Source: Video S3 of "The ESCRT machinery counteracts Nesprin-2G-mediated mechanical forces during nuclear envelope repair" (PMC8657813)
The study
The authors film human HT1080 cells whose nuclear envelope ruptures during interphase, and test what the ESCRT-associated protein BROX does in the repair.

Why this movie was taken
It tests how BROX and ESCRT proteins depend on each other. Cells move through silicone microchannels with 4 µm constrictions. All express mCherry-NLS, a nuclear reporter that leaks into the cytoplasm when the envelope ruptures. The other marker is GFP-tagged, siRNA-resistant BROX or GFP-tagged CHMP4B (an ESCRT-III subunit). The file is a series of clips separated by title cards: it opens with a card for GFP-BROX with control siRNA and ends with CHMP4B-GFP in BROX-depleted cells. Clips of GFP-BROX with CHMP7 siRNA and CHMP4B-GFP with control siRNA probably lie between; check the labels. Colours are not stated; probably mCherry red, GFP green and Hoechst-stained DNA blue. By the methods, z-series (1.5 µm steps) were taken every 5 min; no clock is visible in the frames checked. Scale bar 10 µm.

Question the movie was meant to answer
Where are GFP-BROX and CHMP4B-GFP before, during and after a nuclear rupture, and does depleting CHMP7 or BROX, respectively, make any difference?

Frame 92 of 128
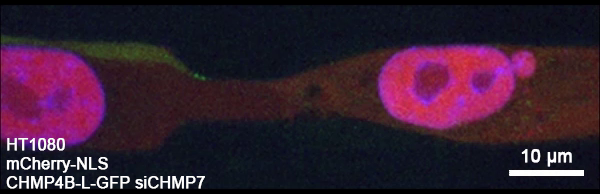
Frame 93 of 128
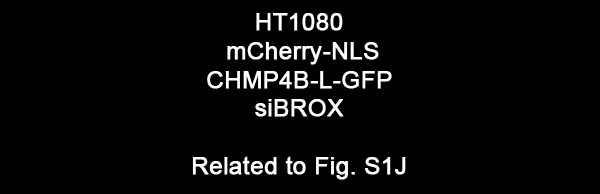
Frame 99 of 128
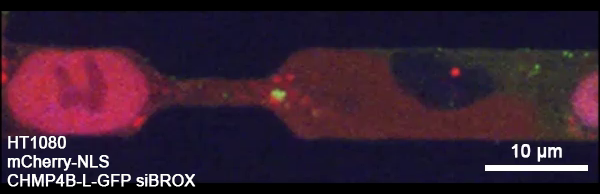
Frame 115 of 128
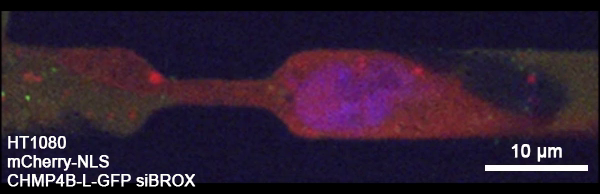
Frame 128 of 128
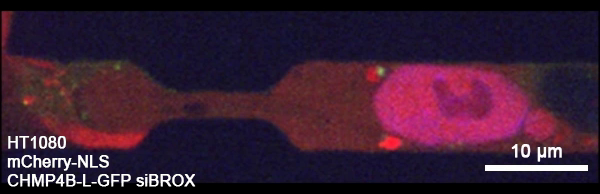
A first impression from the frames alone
The BROX-depleted nucleus stays leaky after its CHMP4B ring has come and gone. Seen in frames: the ring is bright at 109, yet at 113-115 the nucleus is still no brighter in mCherry-NLS than the cytoplasm and has no ring, whereas the control is already refilling at 62. Established: refilling needs both a closed hole and active import. Inference: ESCRT-III assembly alone did not give durable closure, so BROX may act at a later step such as relieving cytoskeletal tension on the envelope. Only one cell is shown, it was squeezed for longer, and the gap looks narrower.

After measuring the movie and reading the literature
Empty nucleus after repair ring: cause undecided
In one cell lacking BROX the nucleus stayed empty of its reporter for about 25 min after its repair-protein ring was last seen, but one of two BROX-expressing cells with a visible patch that could be timed in these films paused as long while held in the gap, so these films cannot say whether losing BROX caused the pause.

First, what could not be tested: no other opened movie shows CHMP4B, and no dwell-matched, rescued or second-reporter cell exists here, so the cause of the pause is untested.

When a nucleus squeezed through a gap tears, a nuclear red protein spills out, the repair protein CHMP4B gathers at the tear, and the red protein later returns. The first reader saw that in a cell lacking BROX the ring disappears while the nucleus stays empty.

That is real in 1 of 1 such cell. The ring is strong in frame 109 only, with a remnant at 110 and none at 111-113. Nuclear red stays at 66-82, against 137 before rupture, until 114. Last ring to 25% refill takes 6 frames, against 2 in the one control. By 115 refilling has begun, a small correction.

The pair is not matched: the control leaves the gap within about two frames of its ring, the BROX-depleted nucleus is held until 114. One of two BROX-expressing control cells with a timed patch also paused: in Video S2 a wild-type BROX cell loses its patch, stays at cytoplasmic level, shows a second patch, and refills after exit, 7 frames after the first patch ended. The other, GFP-BROX siCTRL, took 2 frames. Overall, refilling reached 25% within one frame of exit in 7 of 9 clips.

Evidence against a dwell explanation is also present. In Video S8 the wild-type cell refills inside the gap, starting 3 frames before exit and complete at exit. The BROX-null cell is only 23% recovered at exit and 51% eight frames later. A C408S mutant shows transient rises in the gap and 39% recovery five frames after exit. These fit a genuine BROX effect, although both S8 cells overexpress mini-nesprin and each condition is one cell. By contrast, the siBROX cell studied here recovers after exit much like the Video S2 wild-type cell.

So dwell and BROX loss are both live and may combine: I give dwell a contributing role at about 50% and BROX loss as main cause about 40%. Reporter re-entry may also not equal sealing; a later paper treats them as separate events.

The idea that BROX relieves tension so that assembled ESCRT-III can close the hole is the source paper's own model, with population evidence (Figures 1, 3, 4, S1, S3). It does not plot ring loss against refilling. What is left is an unreported single-cell timing and a loose association with exit, with at least one clear exception. Verdict: observation confirmed, cause undecided here, idea already in the source.

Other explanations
(1) BROX loss leaves the hole open or re-opening although ESCRT-III assembled (first reader and authors). For: population delay with rescue, unchanged CHMP4B recruitment frequency, nesprin-2 epistasis, siBROX plateaus and second dips; and in mmc9 the WT cell fully refills at exit while the BROX-null cell is at 23% on exit and 51% 8 frames later, which goes against my dwell reading. Against for this cell: one WT cell pauses as long, and after exit the siBROX cell regains 34% at once and 56% at 3 frames, against 59% at 3 frames in mmc3 WT and 68% at 2 in siCTRL. About 40% as the main cause of this pause; it can act together with dwell. (2) Hole sealed, import slow: about 20%, overlapping; mCherry-NLS cannot separate them and a 2025 paper argues re-entry and sealing are distinct. (3) Ring persisted out of plane or re-formed between samples: about 20%. (4) Optical thickness: modest; the wide rear part is also dim, 67-84 at 109-113 against 146. (5) Noise or editing artefact: under 3%.

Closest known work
Nearest opened: PMC8657813 (source): CHMP4B arrives without BROX yet reporter recovery is late, explained by tension on the envelope. Left over: only a single-cell timing of ring loss against refilling, and a loose, not universal, association of refilling with exit. PMC12715200 (opened, passages): reporter re-entry near normal after CHMP2A loss; recompartmentalisation and resealing argued to be separate events. PMC5896979 (opened, passages): HT1080 in constrictions, longer NLS rupture duration after CHMP7 depletion; no refill-versus-exit comparison in passages read. PMC11445188 (opened, passages): laser rupture, LEMD2 and CHMP7. Not opened: PMC4833568 (Denais 2016; not in the open collection), Raab 2016, PMC11365527 (Ader 2023).

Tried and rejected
Rejected: my own first claim that refilling follows constriction exit as a rule; measuring mmc9, which I had only viewed, gave a WT counterexample (refill 3 frames before exit) and a BROX-null cell that stays poorly refilled after exit. Rejected: my claim that the siBROX cell shows ordinary post-exit recovery means BROX is irrelevant. Front-lobe refilling in the siBROX pause: none before 114-115. CHMP4B-GFP as second leak reporter: unsafe (exclusion, thickness, regulated localisation). Late siBROX ratios (after about 119), C408S ratios and early siCHMP7 masks (31-35) used cautiously. mmc2 and mmc5 are flat-substrate cells, viewed not measured; mmc6, mmc7, mmc8 not opened.

